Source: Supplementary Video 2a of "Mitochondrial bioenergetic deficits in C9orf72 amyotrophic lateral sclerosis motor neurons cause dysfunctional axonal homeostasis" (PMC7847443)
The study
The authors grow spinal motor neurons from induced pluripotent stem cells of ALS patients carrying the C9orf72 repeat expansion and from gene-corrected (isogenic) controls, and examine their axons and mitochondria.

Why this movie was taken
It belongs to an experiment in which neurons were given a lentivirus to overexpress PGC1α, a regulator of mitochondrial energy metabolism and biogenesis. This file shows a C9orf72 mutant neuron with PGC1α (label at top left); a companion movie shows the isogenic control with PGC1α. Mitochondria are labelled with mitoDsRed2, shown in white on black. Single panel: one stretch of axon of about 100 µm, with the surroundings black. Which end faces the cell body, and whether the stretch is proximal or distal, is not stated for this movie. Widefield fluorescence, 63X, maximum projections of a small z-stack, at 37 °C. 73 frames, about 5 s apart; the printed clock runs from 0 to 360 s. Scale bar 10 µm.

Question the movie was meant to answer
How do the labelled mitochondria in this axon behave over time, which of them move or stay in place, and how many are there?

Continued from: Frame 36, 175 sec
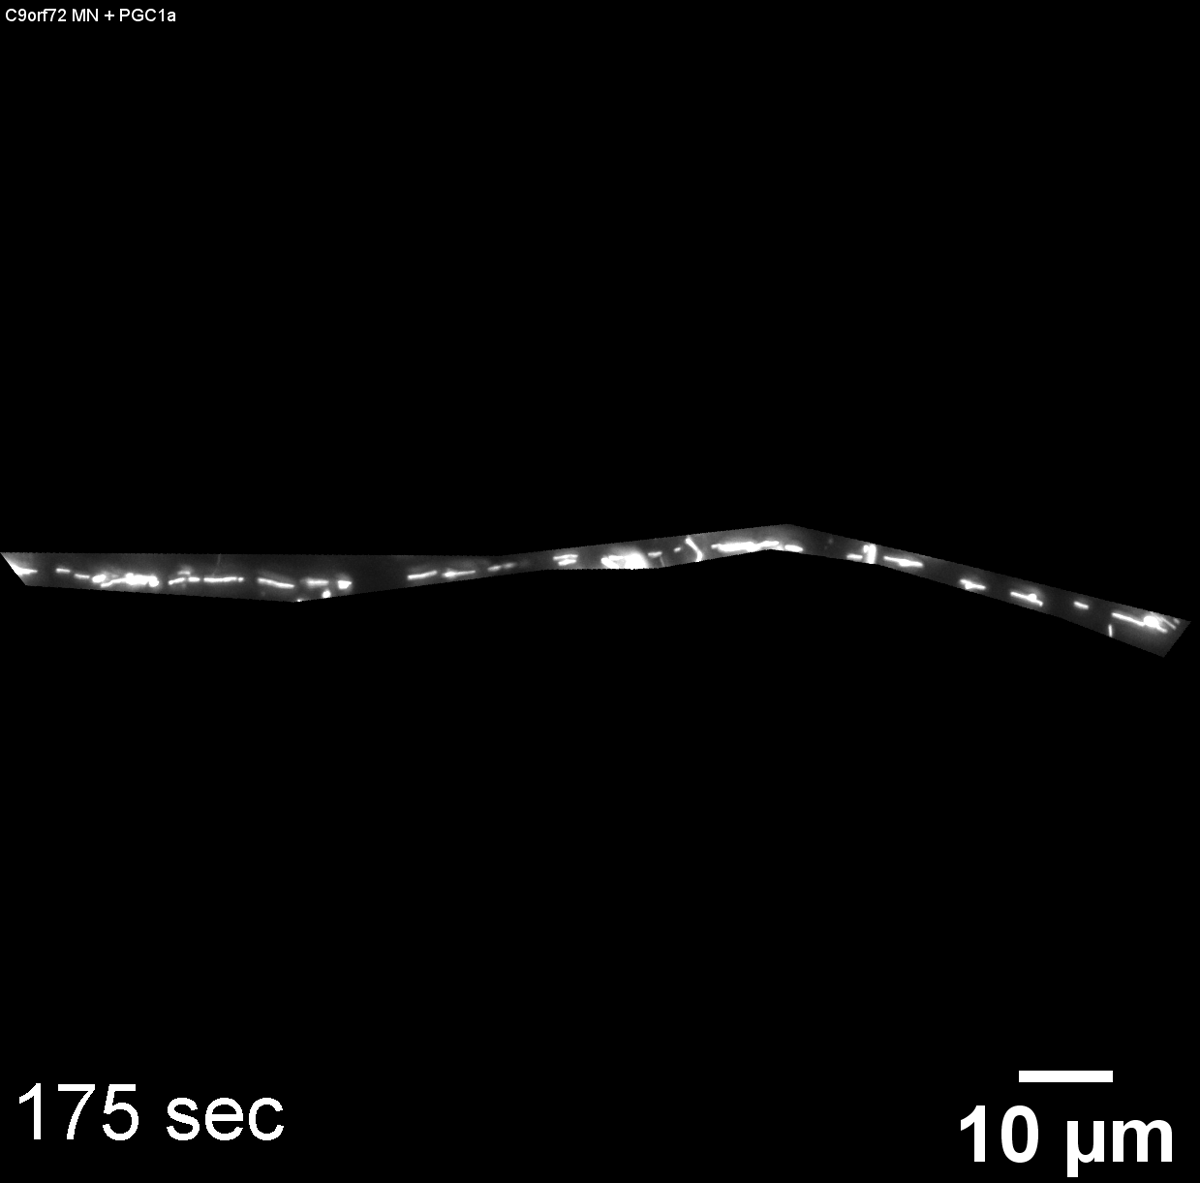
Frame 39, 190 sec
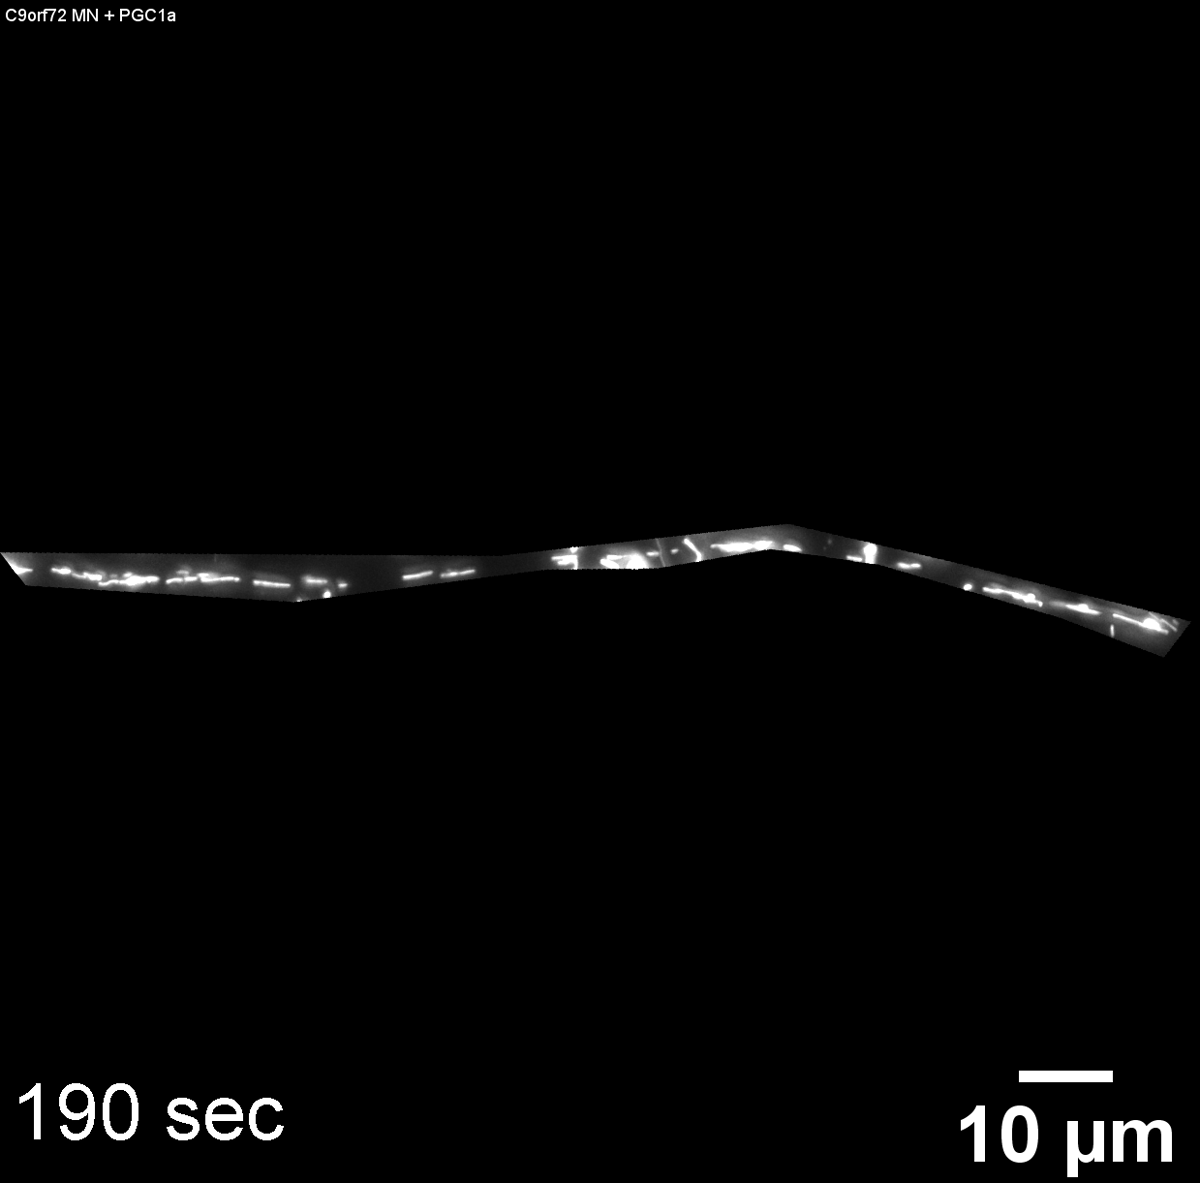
Motors carry mitochondria outward along the arm beyond the bend, probably in sequence past parked ones. By 180 s the rod beside the oblique mass gives way to a resident about 2–3 µm long and a similar traveller just beyond it. The traveller covers about 2.5 µm by 185 s (roughly 0.5 µm/s). By 190 s it has left that site and the next two rods form one strand, so it probably sped up to about 1 µm/s and slid in among them; fusion is unproven.

The converged rod separates at 180 s into a stationary small mitochondrion and a rod that edges outward, supporting overlap over fusion. The small mitochondrion near the far end lengthens by 190 s, perhaps as another overlaps it.

The two small pieces beyond the far rod pair are gone by 180 s, destination unclear. Toward the outer accumulation, neighbouring rods bridge at 185 s, then separate as the next two join, suggesting an outward traveller. The accumulation cores stay parked.

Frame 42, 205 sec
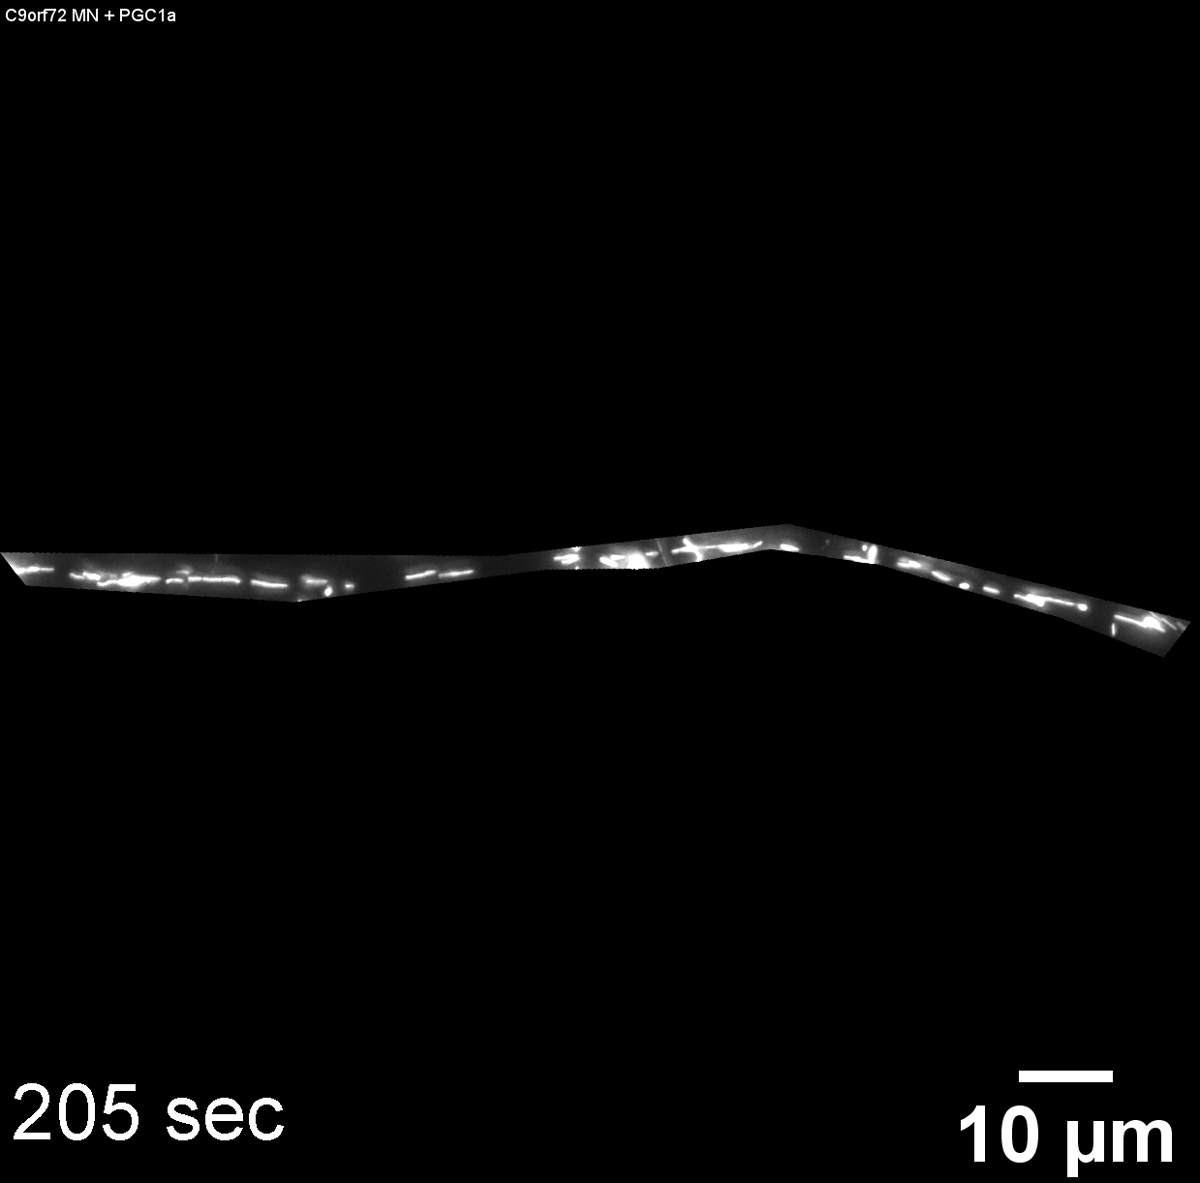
Motors pull the crowded group beyond the bend apart in both directions. By 195 s the small mitochondrion near the far end is compact again and the neighbouring strand thickens, so the organelle overlapping it probably moved toward the bend and in among those rods. The strand separates by 200 s. By 205 s one piece has passed the stationary small mitochondrion toward the bend, while another extends about 2 µm outward, each at roughly 0.4–0.5 µm/s. Sliding of overlapped mitochondria explains this most simply; fission is possible.

Outward traffic also leaves the bend rod. It briefly joins its small neighbour at 195 s, a faint piece lies beyond them at 200 s, and the mitochondrion beside the oblique mass is fuller by 205 s (about 0.6 µm/s).

Before the bend, a lengthwise piece now bridges the oblique mitochondrion and the bend rod, origin unresolved. At the outer end, the end rod lengthens as the adjacent group shortens, supporting the suggested outward traveller. Both accumulation cores stay parked.

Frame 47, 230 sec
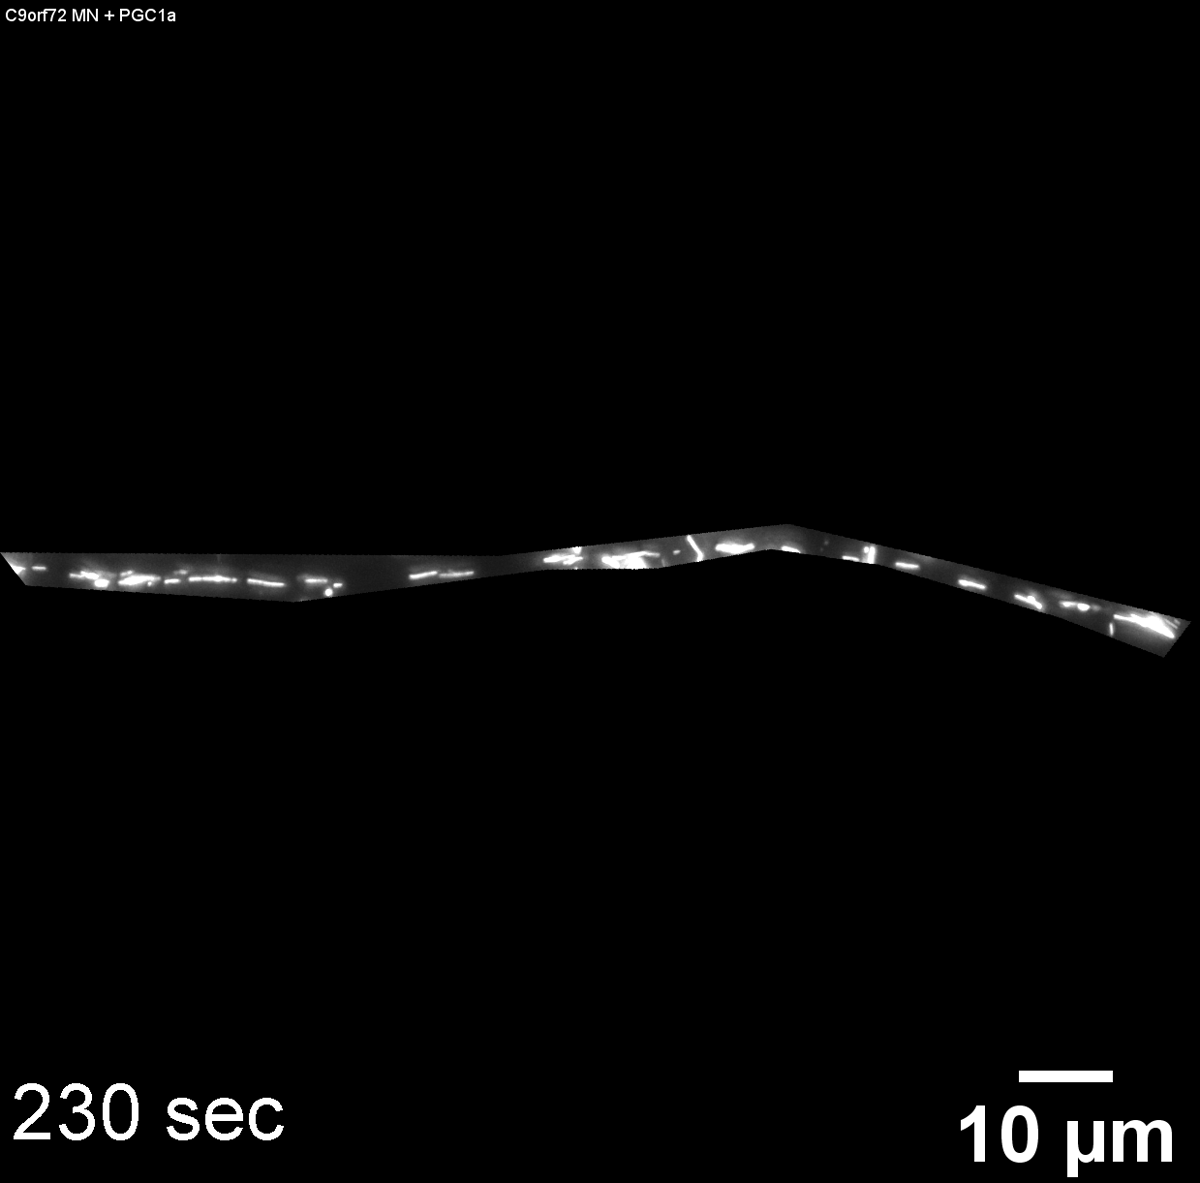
Motors carry a mitochondrion from the crowded group beyond the bend to the group at the far end. The long rod there separates by 210 s, travels about 2 µm by 215 s (roughly 0.4–0.5 µm/s), and becomes inseparable from the end group by 225 s. A small piece then leaves the same crowded group, slowly approaching the stationary small mitochondrion and probably lying alongside it by 230 s. Closer to the bend, three short pieces give way to one rod, by overlap or departure; fusion is unproven.

Another organelle probably heads the opposite way: a thin strand leads from the oblique mass to the bend at 215 s, the bend rods join at 220 s, and a piece lies past them at 225 s, implying over 1 µm/s. The rods separate again, favouring passage over fusion. The longer bend rod now measures about 4 µm, down from about 6 µm at the start, so part of it has left: it was probably at least two overlapping mitochondria.

The outer accumulation has opened into two clusters by 230 s, so its apparently parked core can rearrange; it was probably several overlapping mitochondria. The central accumulation and most other long rods stay put.

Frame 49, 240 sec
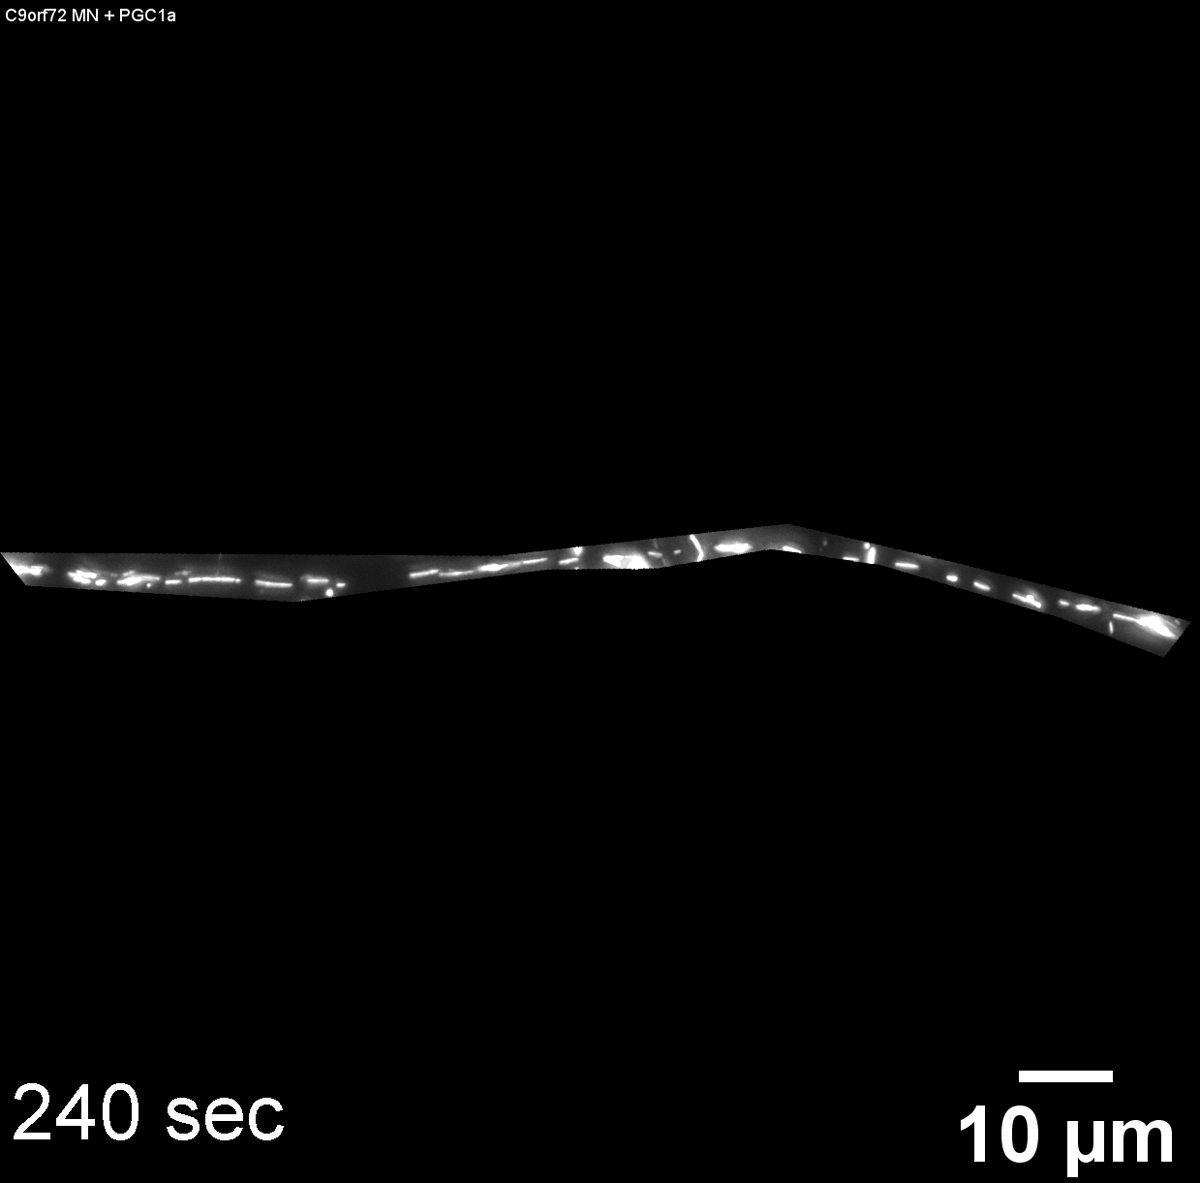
Motors launch at least two mitochondria from the staggered rods before the central accumulation, both heading outward, so the site is less a parking place than a stop where travellers pause beside a resident. At 235 s the group stretches about 2 µm into the shorter gap. By 240 s a thick mitochondrion has covered roughly 5 µm (about 1 µm/s) and nearly touches the far rod pair, a thinner one trails it by 1–2 µm, and a short piece stays behind. Their quick separation fits release of overlapped organelles, though fission is possible.

At the central accumulation's bend-facing edge, a small piece stays put while its link to the core is lost.

Beyond the bend, the longer rod separates into a small mitochondrion edging about 1 µm toward the bend and a rod farther out, supporting the earlier reading that one lay alongside another. The next crowded group also opens into a small piece and a rod. At the outer end, the end rod fills out by 240 s, probably through an arrival of unknown origin. Most others remain parked.

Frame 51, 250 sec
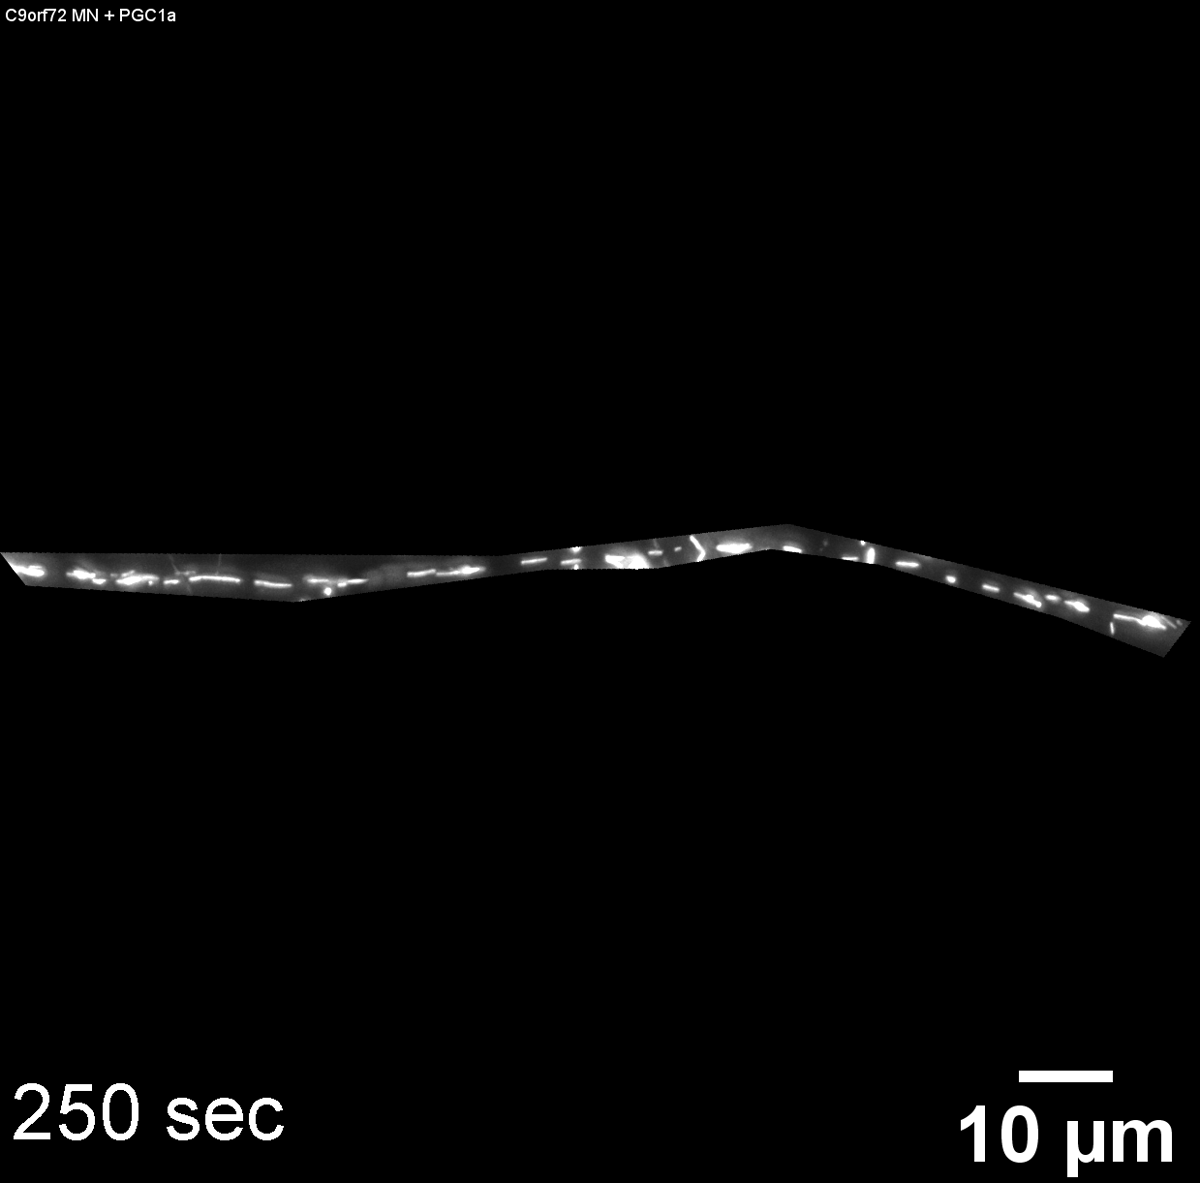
Motors deliver the thick mitochondrion to a resident pair, while its thinner companion stalls in the shorter gap, so organelles released from the same stop need not keep travelling together. By 245 s the leader has covered about 4 µm (roughly 0.8 µm/s) and overlaps the far rod pair as one strand. The thinner one barely moves, perhaps because its motors disengaged or opposing motors balanced.

By 250 s the pair separates, its rod nearer the bend fuller, and at the same moment the small mitochondrion across the long gap becomes a rod about 3 µm long with faint material trailing in the gap. Two readings fit. The thick piece may have been two overlapped mitochondria, one running on outward at over 1 µm/s and one staying beside the pair; or it halted whole and a different organelle left. Either way the pair comes apart again, so lasting fusion of all of them is unlikely.

Beyond the bend, one short mitochondrion advances about 1 µm outward and stops. Farther along, a small piece and rod overlap, then separate, both about 1 µm nearer the bend, again more like sliding than fusion. The accumulation cores stay put.

